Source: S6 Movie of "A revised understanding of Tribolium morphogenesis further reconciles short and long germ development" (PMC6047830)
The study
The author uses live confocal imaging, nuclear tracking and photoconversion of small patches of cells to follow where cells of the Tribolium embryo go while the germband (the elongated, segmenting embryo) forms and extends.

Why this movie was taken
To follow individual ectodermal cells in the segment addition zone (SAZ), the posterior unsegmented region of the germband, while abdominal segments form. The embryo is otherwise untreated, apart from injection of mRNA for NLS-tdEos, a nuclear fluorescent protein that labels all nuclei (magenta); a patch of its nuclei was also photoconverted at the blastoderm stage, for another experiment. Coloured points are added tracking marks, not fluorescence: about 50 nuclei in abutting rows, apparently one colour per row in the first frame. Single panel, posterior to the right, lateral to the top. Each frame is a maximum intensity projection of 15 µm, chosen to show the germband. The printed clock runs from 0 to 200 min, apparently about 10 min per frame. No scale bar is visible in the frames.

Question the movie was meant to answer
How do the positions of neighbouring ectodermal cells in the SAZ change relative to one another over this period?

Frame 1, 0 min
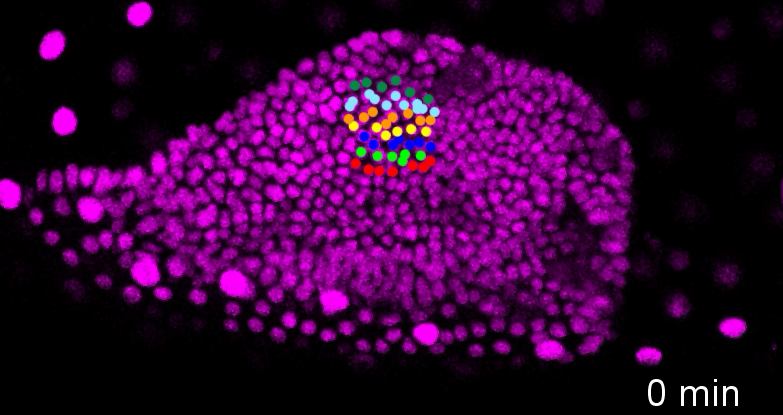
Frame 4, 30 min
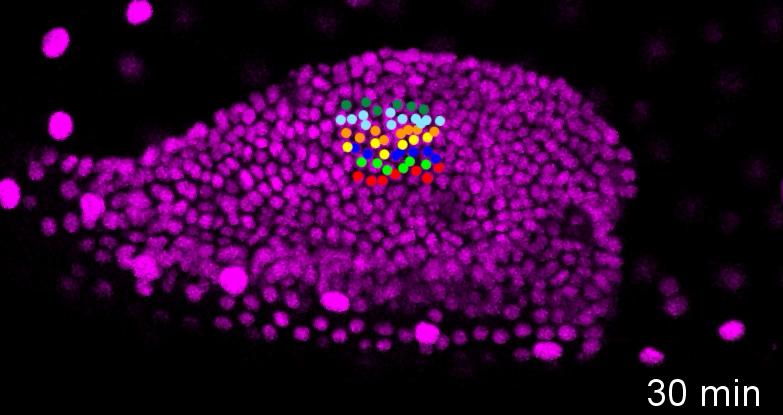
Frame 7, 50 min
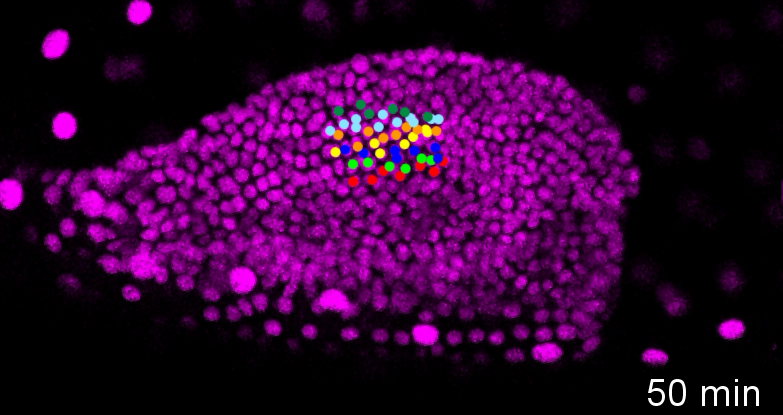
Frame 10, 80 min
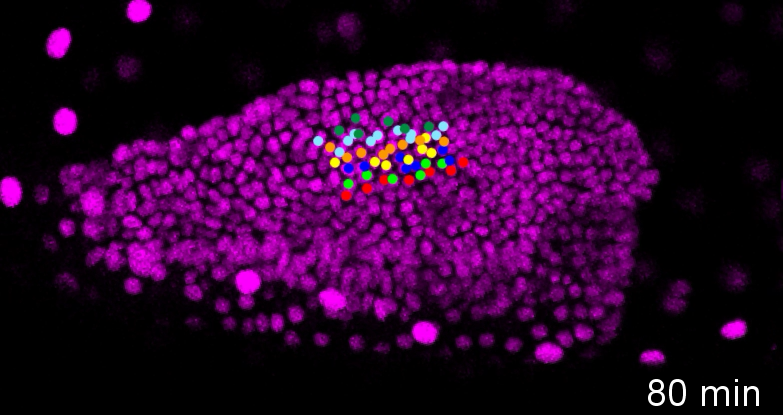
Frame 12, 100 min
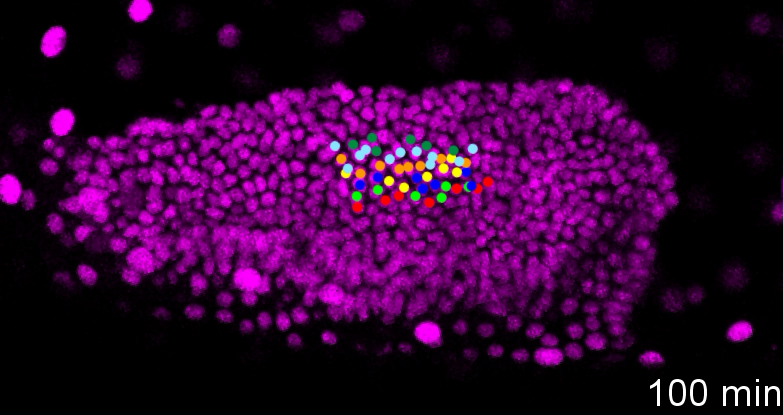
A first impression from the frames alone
Rows shear past one another: the medial row shifts steadily backward relative to the lateral rows. At 0 min the mean positions of the second (lateral) and seventh (most medial) rows along the anterior-posterior axis nearly coincide. By 80 min the medial row lies roughly one to two nuclear spacings further back, and by 200 min roughly three (eye estimates from the marks). The offset survives the back-and-forth sliding, so it is internal to the tissue. Symmetric convergent extension about the patch centre need not produce it. It suggests simple shear on top of intercalation, with midline tissue streaming backward faster than lateral tissue. The notes describe stretching and mixing but not this one-sided offset. A tilt or bend of the sheet could mimic part of it.

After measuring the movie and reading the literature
Beetle cell rows offset by turning and stretching
In one elongating beetle embryo, rows of tracked cells nearer the midline end up further back than rows nearer the edge, because the patch turns by about 14 degrees in the first 80 minutes and is then stretched lengthwise, rather than because the rows slide steadily past one another.

What could not be tested comes first. This is one patch on one flank of one embryo. The reader's own two tests, positions on the 3D surface and the mirror flank, are missing: there is no depth, and S5, the same embryo, failed its positive control. In S7, another embryo, an unvalidated measurement showed the offset's sign but not the turn (F_yx 0.00).

As a beetle embryo lengthens, the tissue behind its last-formed segments narrows and stretches. The author marked about 50 nuclei in seven rows to show cells pushing between their neighbours. The first reader saw that the row nearest the midline also ends up further back, and proposed that rows slide past one another.

The offset is real. The medial row starts level with the second lateral row (-0.4 px) and lies 24.5 px further back at 80 min and 41.7 px at 200 min, about 2.4 and 3.6 nuclear spacings. The more medial row has moved further back in 19 of 21 row pairs by 80 min and 18 of 21 by 200 min.

The mechanism is only partly right. Sliding along rows would not turn them, yet the tilt shifts the same way in 7 of 7 rows, in 7 of 8 time steps to 80 min. Off-diagonal gradient terms are equal and opposite, +0.19 and -0.18 per hour, the mark of rotation: 13.6 degrees, range 10.7 to 18.0. Rotation plus stretch beats row shear plus stretch in 200 of 200 block bootstraps. It is a trend in a noisy tissue: 44 of 62 local triangles turn with the patch by 80 min, and 34 of 58 by 200 min.

Between 80 and 200 min there is no net shear or rotation, and lengthening the existing offset predicts 40 px against 41.7 observed. That balance hides a reversal of about 4 degrees and a second turn of about 4. So the later growth is passive stretching in net terms, not at each step.

Neighbouring regions turn by different amounts, +5.8 degrees in front, -0.6 behind and -5.1 medially by 80 min, and posterior displacement rises towards the middle of the sheet. This supports the reader's idea that medial tissue leads, here. Why the patch turns is untested; a narrowing waist is my inference.

Fig 4 of the paper displays these marks, and the text reports intercalation and a germband rotating within the serosa; nothing I read measures the offset. Nearest opened paper: the source itself. What is left as new is a measured offset and its split into turn plus stretch: a modest result.

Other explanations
1. Steady simple shear between rows (the reader's reading), about 15%. For: F_xy positive, medial tissue further back in 18 of 21 row pairs, and the unvalidated S7 edge looks shear-like (F_yx 0.00). Against: F_yx equal and opposite, 7 of 7 rows tilt, 0 of 200 bootstraps prefer it.
2. Projection or tilt of a curved sheet as a major contributor, about 15%. Not testable without z. A sheet rolled about the egg's long axis would keep x unchanged (inference), but apparent angles could alter.
3. Whole germband turning in the egg as sole cause, about 5-10%. For: the paper says the germband rotates within the serosa. Against: regions turn by different amounts and signs.
4. Pure convergent extension with tilted axes, under 5%: AIC 480 against 417 for the full fit.
5. Tracking error, under 2%: masked correlation agrees in the patch to 80 min.

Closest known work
Nearest opened: PMC6047830 (source; opened in passages). Same cells, same convergent extension by intercalation. Left as new: a measured row offset and its split into early turn plus stretch, for one patch.
PMC8642913 (opened in passages): image velocimetry of Tribolium gastrulation; its vortex-like pattern is in serosa cells, earlier.
PMC5633189 (opened in passages): proliferation during Tribolium elongation; no medial-lateral displacement profile in what I read.
PMC11087055 (abstract only): counter-rotating bilateral flow along the chick midline; same kind of flow, different animal.
PMC13569860 (abstract only): light-sheet Tribolium gastrulation and early elongation data that might allow a 3D test.
Nakamoto 2015 and Benton 2013, the likeliest places for earlier cell-flow data, did not come up in searches, so prior reporting is not excluded.

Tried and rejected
Mirror flank in S5: AP stretch 1.09 on the patch side where the marks give 2.29, so it failed its control. S7: AP stretch only 1.05-1.15 and F_yx 0.00 at the edge at 80 min; upper region F_xy -0.14; not validated, reported as not supporting. First S5/S7 run returned nothing. Duplicate frame: harmless. Extra marks late from division or separated overlaps: offset persists in row means and in leave-one-row-out fits. Steady growth by shear: rejected. My earlier wording that nothing happens after 80 min: narrowed, since a reversal and second turn cancel.

